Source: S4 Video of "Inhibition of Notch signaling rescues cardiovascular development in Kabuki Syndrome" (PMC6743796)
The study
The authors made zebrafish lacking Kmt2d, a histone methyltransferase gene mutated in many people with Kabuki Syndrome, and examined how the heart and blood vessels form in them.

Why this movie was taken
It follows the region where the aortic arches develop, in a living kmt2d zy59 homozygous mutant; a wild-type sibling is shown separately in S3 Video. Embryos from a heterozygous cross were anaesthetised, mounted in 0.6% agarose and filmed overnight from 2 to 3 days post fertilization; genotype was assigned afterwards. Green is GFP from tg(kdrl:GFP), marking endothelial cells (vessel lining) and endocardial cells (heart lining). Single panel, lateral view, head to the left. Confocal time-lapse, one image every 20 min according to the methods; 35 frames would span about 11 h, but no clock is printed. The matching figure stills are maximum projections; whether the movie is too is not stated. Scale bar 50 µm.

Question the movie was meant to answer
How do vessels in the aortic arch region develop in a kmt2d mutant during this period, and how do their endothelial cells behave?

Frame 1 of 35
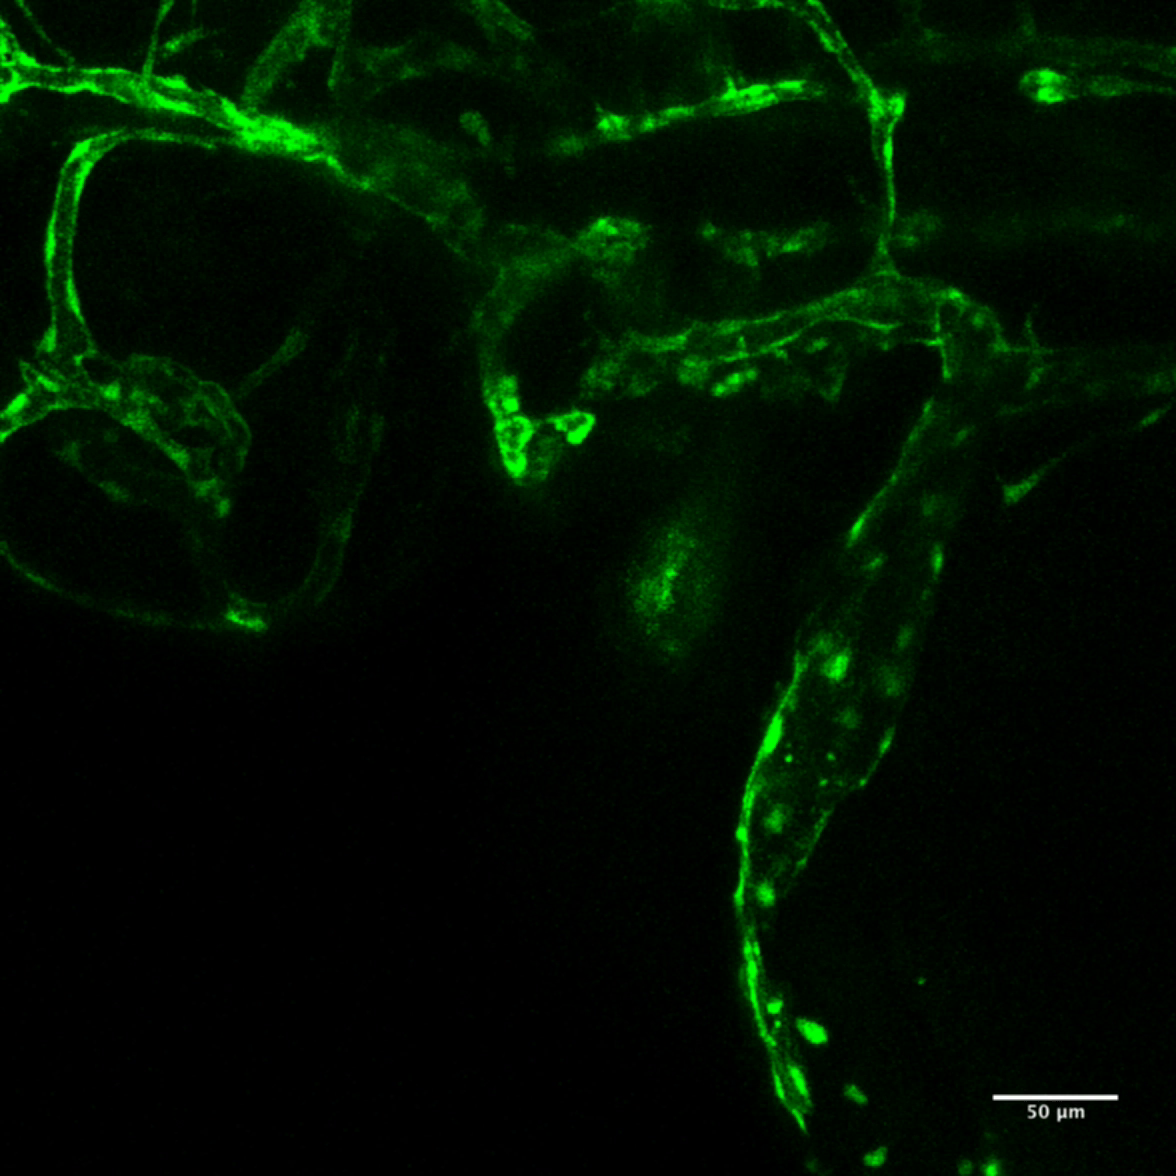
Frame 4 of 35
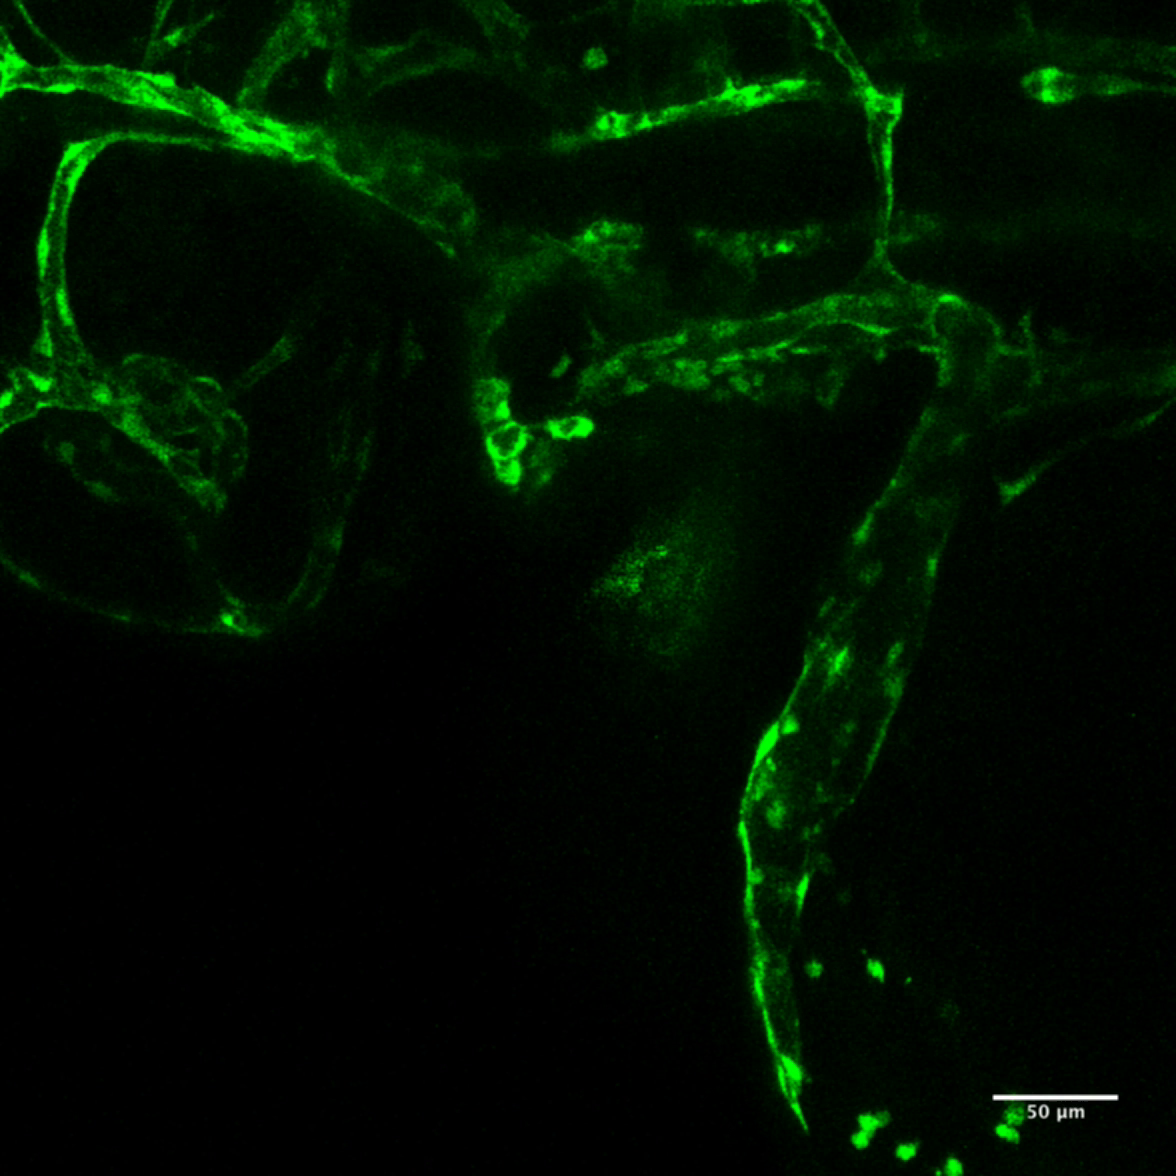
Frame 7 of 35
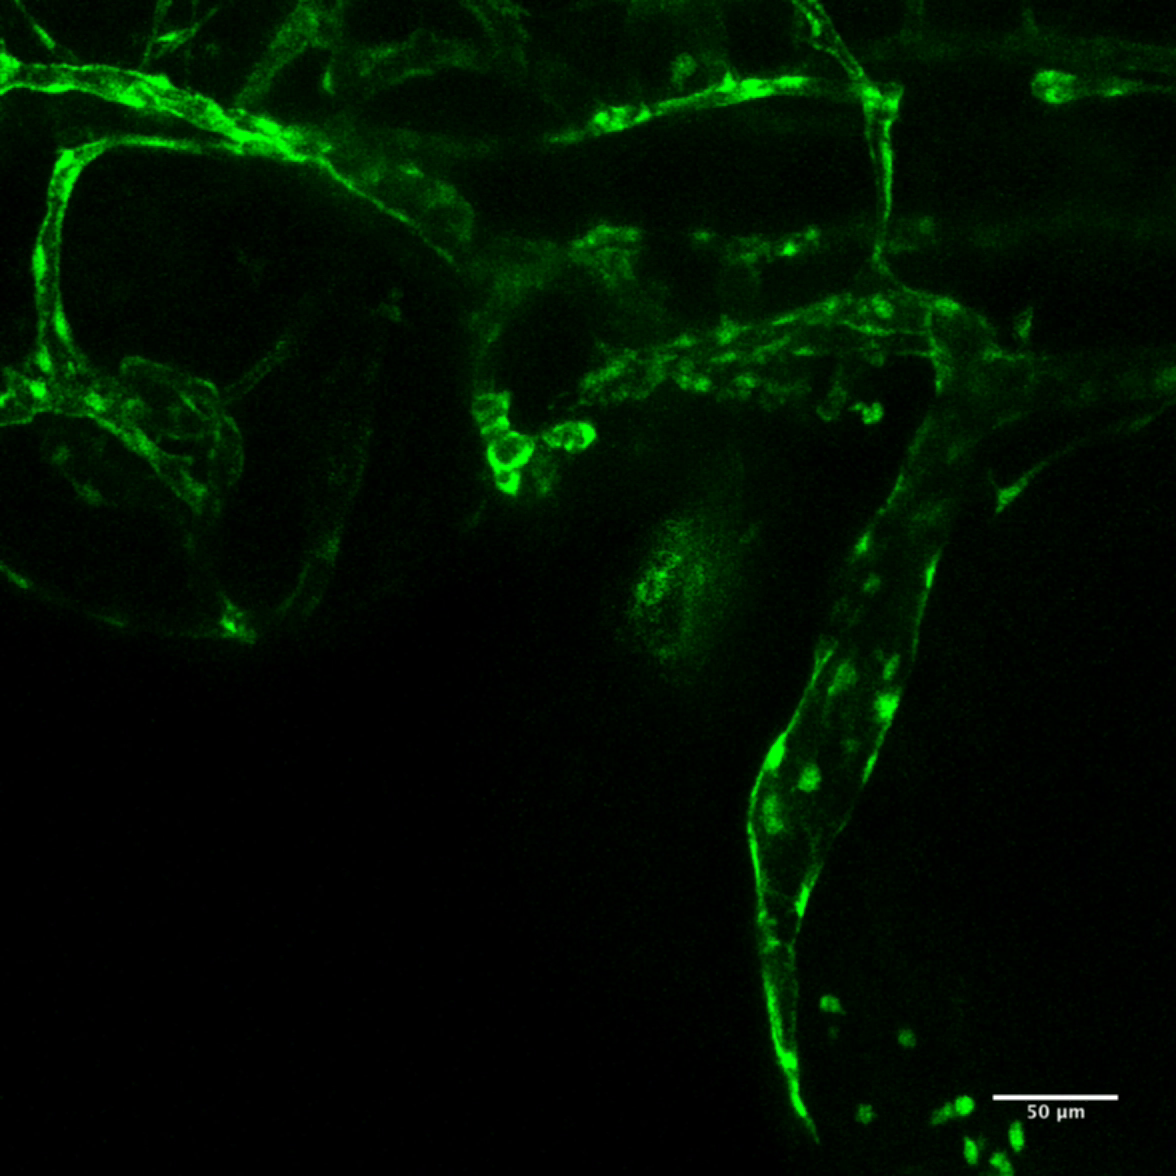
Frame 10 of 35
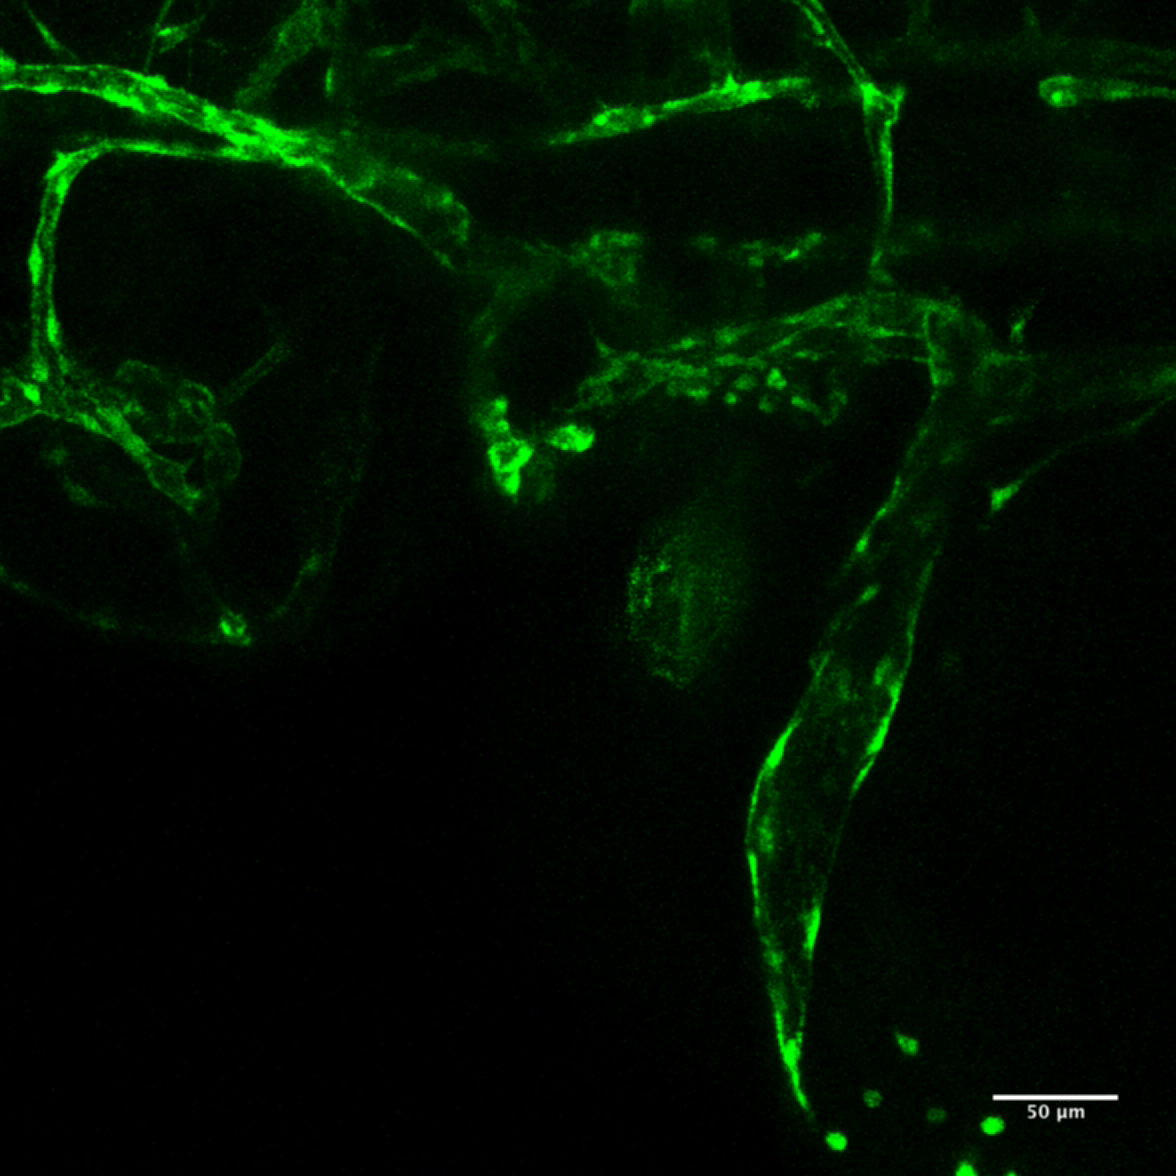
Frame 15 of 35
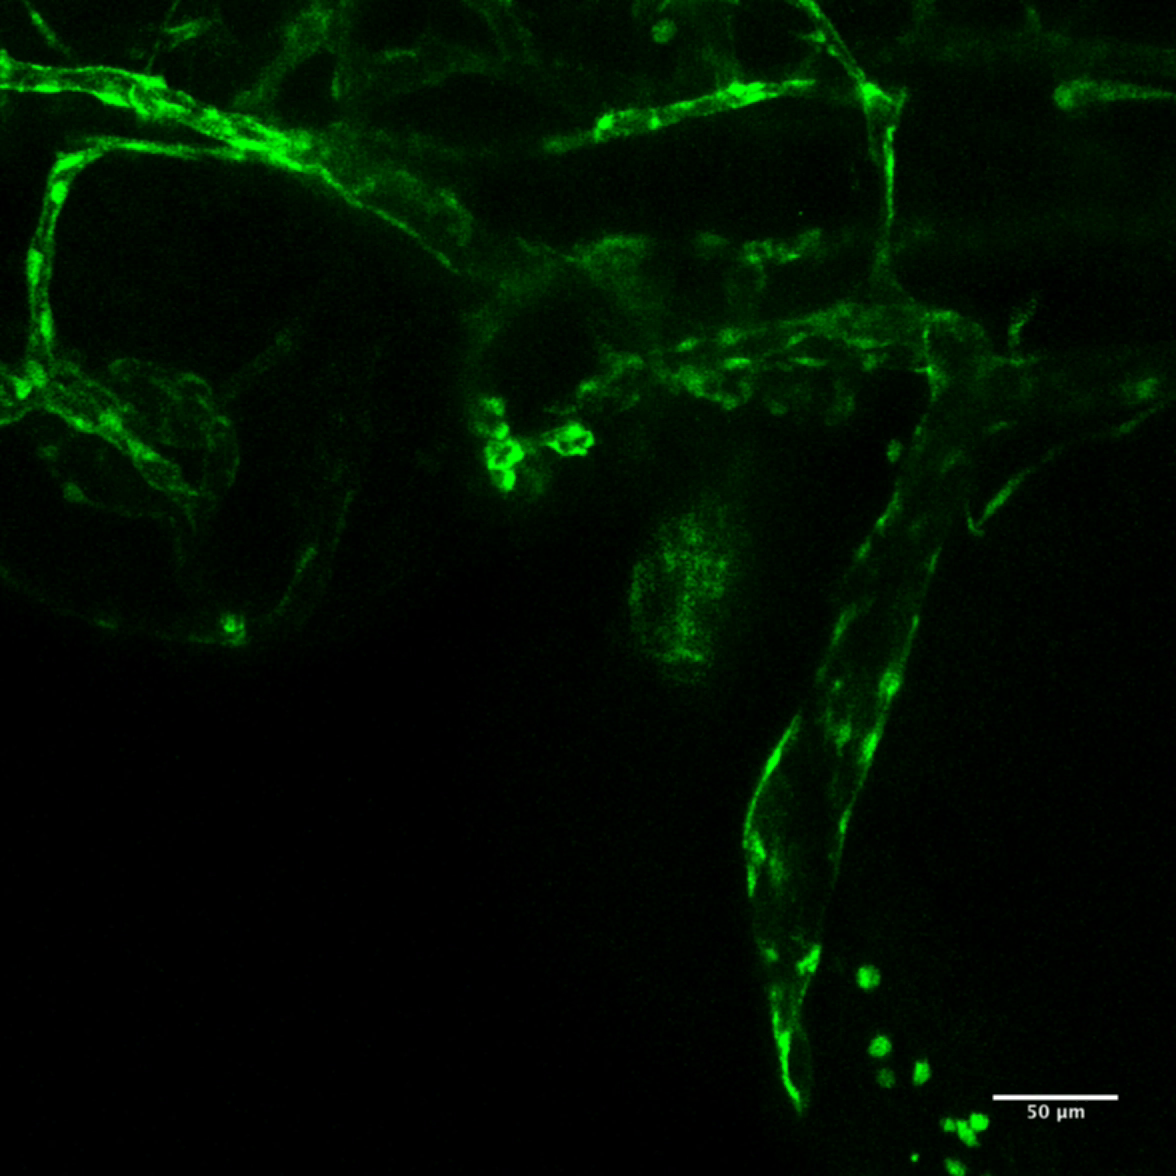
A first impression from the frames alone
Arch cells repeatedly open and fill cavities without joining them into a tube. The rearmost cell is ring-shaped early, fills in around frame 10, is a ring again through about frames 13-20, is mostly filled around frames 22-26, and reopens around frames 30-31 and 35. A thin thread to its neighbour persists. Arch angioblasts normally connect and merge lumens. Repeated opening without fusion would suggest that cavities can form but are not stabilised or coupled, perhaps because flow or junctional polarity is missing. This would be a different defect from failure to specify or move endothelial cells. Whether the rings are lumens, vacuoles or focus effects is unresolved.

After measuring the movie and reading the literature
Flickering rings at a stunted artery's tip
In one fish lacking Kmt2d, the tip of a small early head artery shows and loses dark pockets, but a normal fish's artery tip fluctuates almost as much from frame to frame, so this is no evidence that cells open cavities and fail to join them.

The proof this idea needs is missing: no tracer, stack or junction label shows that the dark centres are lumens, or whether they connect. What can be tested counts mostly against it.

The cells are not failed branchial-arch angioblasts. The source figure of this same movie labels the cluster AA1 and the opercular artery (ORA), vessels that kmt2d mutants do form. The 'rearmost cell' lies at the ORA tip; whether it is one cell is unknown.

The changing appearance is real in 1 body of 1 embryo. A closed dark centre is present in 25 of 35 frames, and the reported timetable is roughly but not exactly right. Counting unclosed pockets as well, the dark space persists from frame to frame (autocorrelation 0.50), whereas rim closure is less regular (0.19, p = 0.09). Many fillings are therefore a dim gap in the rim. Pockets move and can be double.

The comparisons are telling but few. The wild-type ORA tip in S3 has a closed hole in 14 of 16 early frames, with nearly the same frame-to-frame change (0.065 against 0.078). The one other 2 dpf mutant, S8, has a tube capped by a ring in 20 of 20 frames, with a step of 0.087. Some numbers go against me: S4 lacks a closed hole more often (10/35 against 2/16 and 0/20), its pocket depth varies more, and no tube wall is visible beside it. S8 may also differ in age or severity.

Focus is only partly tested. Holes do not follow regional or local sharpness, but they deepen when the whole body is brighter (rho 0.54, p = 0.0007). That could be swelling or better sampling in depth; the wild-type tip shows the same relation (0.55).

I favour a small, poorly opened ORA tip seen end-on, with walls and cell bodies shifting in projection (about 60%, inferred). Real collapse and re-inflation is about 20%, a depth effect about 15%, and uncoupled cavities about 5%. I could not show that the bright body's position causes the filling.

Even the strongest rival would be a known behaviour: lumens form and collapse repeatedly under erratic flow, during pruning, or appear as isolated pockets in rasip1 mutants. The paper shows the rings in stills and calls mutant AA1 and ORA abnormal; in the text and figures I read it does not describe the opening and filling. All that could be new is the place and genotype, in one embryo.

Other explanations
1) Real lumen inflation and collapse, for example from weak flow: about 20%. For: known behaviour; hole depth rises with the body's total brightness (rho 0.54), which could be swelling. Against: no flow record; the wild-type tip shows the same relation (0.55).

2) Local depth or projection effect as main cause: about 15%. For: the same brightness relation could mean better sampling of the body; the methods give a 10x dry lens and appear to give 2.88 µm z steps, against holes 3.6-5.4 µm across. Against: no relation to edge sharpness (0.20, p = 0.25) or to regional sharpness.

3) Cavities that form but cannot join (first reader), vacuoles or isolated pockets: about 5%. For: small separate body, two pockets at frame 15. Against: identity as ORA; tube in the other mutant.

4) Dark centre is the nucleus: below 3% (included above); bright, not dark, spots look like nuclei in the large vessels.

5) Bleaching alone: no, holes return at frames 27, 31, 35.

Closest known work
PMC4610218 (opened at passages), the nearest: says unicellular lumens collapse easily when pressure drops and re-inflate, and that lumens form and collapse repeatedly under erratic flow (citing Lenard 2013, not opened). Same: repeated opening and loss. Differs: trunk vessels, lumen identity shown.

PMC8380458 (opened at passages): rasip1 mutants have transient luminal pockets, seen as missing kdrl:EGFP and not filled by tracer. Differs: proof that pockets are isolated.

PMC4401649 (opened at passages): compartments deflate and inflate during pruning.

PMC11564304 (abstract only): fragmented apical domains in heg1/krit1 mutants.

What would be left as new: only the site (ORA tip) and genotype (kmt2d), in one embryo, with lumen unproven.

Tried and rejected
Global focus, three regions: no relation. Local edge sharpness: no relation. Integrated brightness: positive relation, cause ambiguous. Synchrony with the neighbouring AA1 ring: none (rho -0.08, p = 0.63). Bright-body position: none. Consecutive duplicated frames: none. First segmentation missed unclosed pockets, so a second measure was added. Positive control: S8's obvious ring scored 0.22-0.59 in 20 of 20 frames. Wild-type frames after 16 excluded from the main comparison because the crop then holds straight tube. S9 (file s021), called S11 in my first draft, is wild type with DAPT and was viewed but not scored. First script failed.

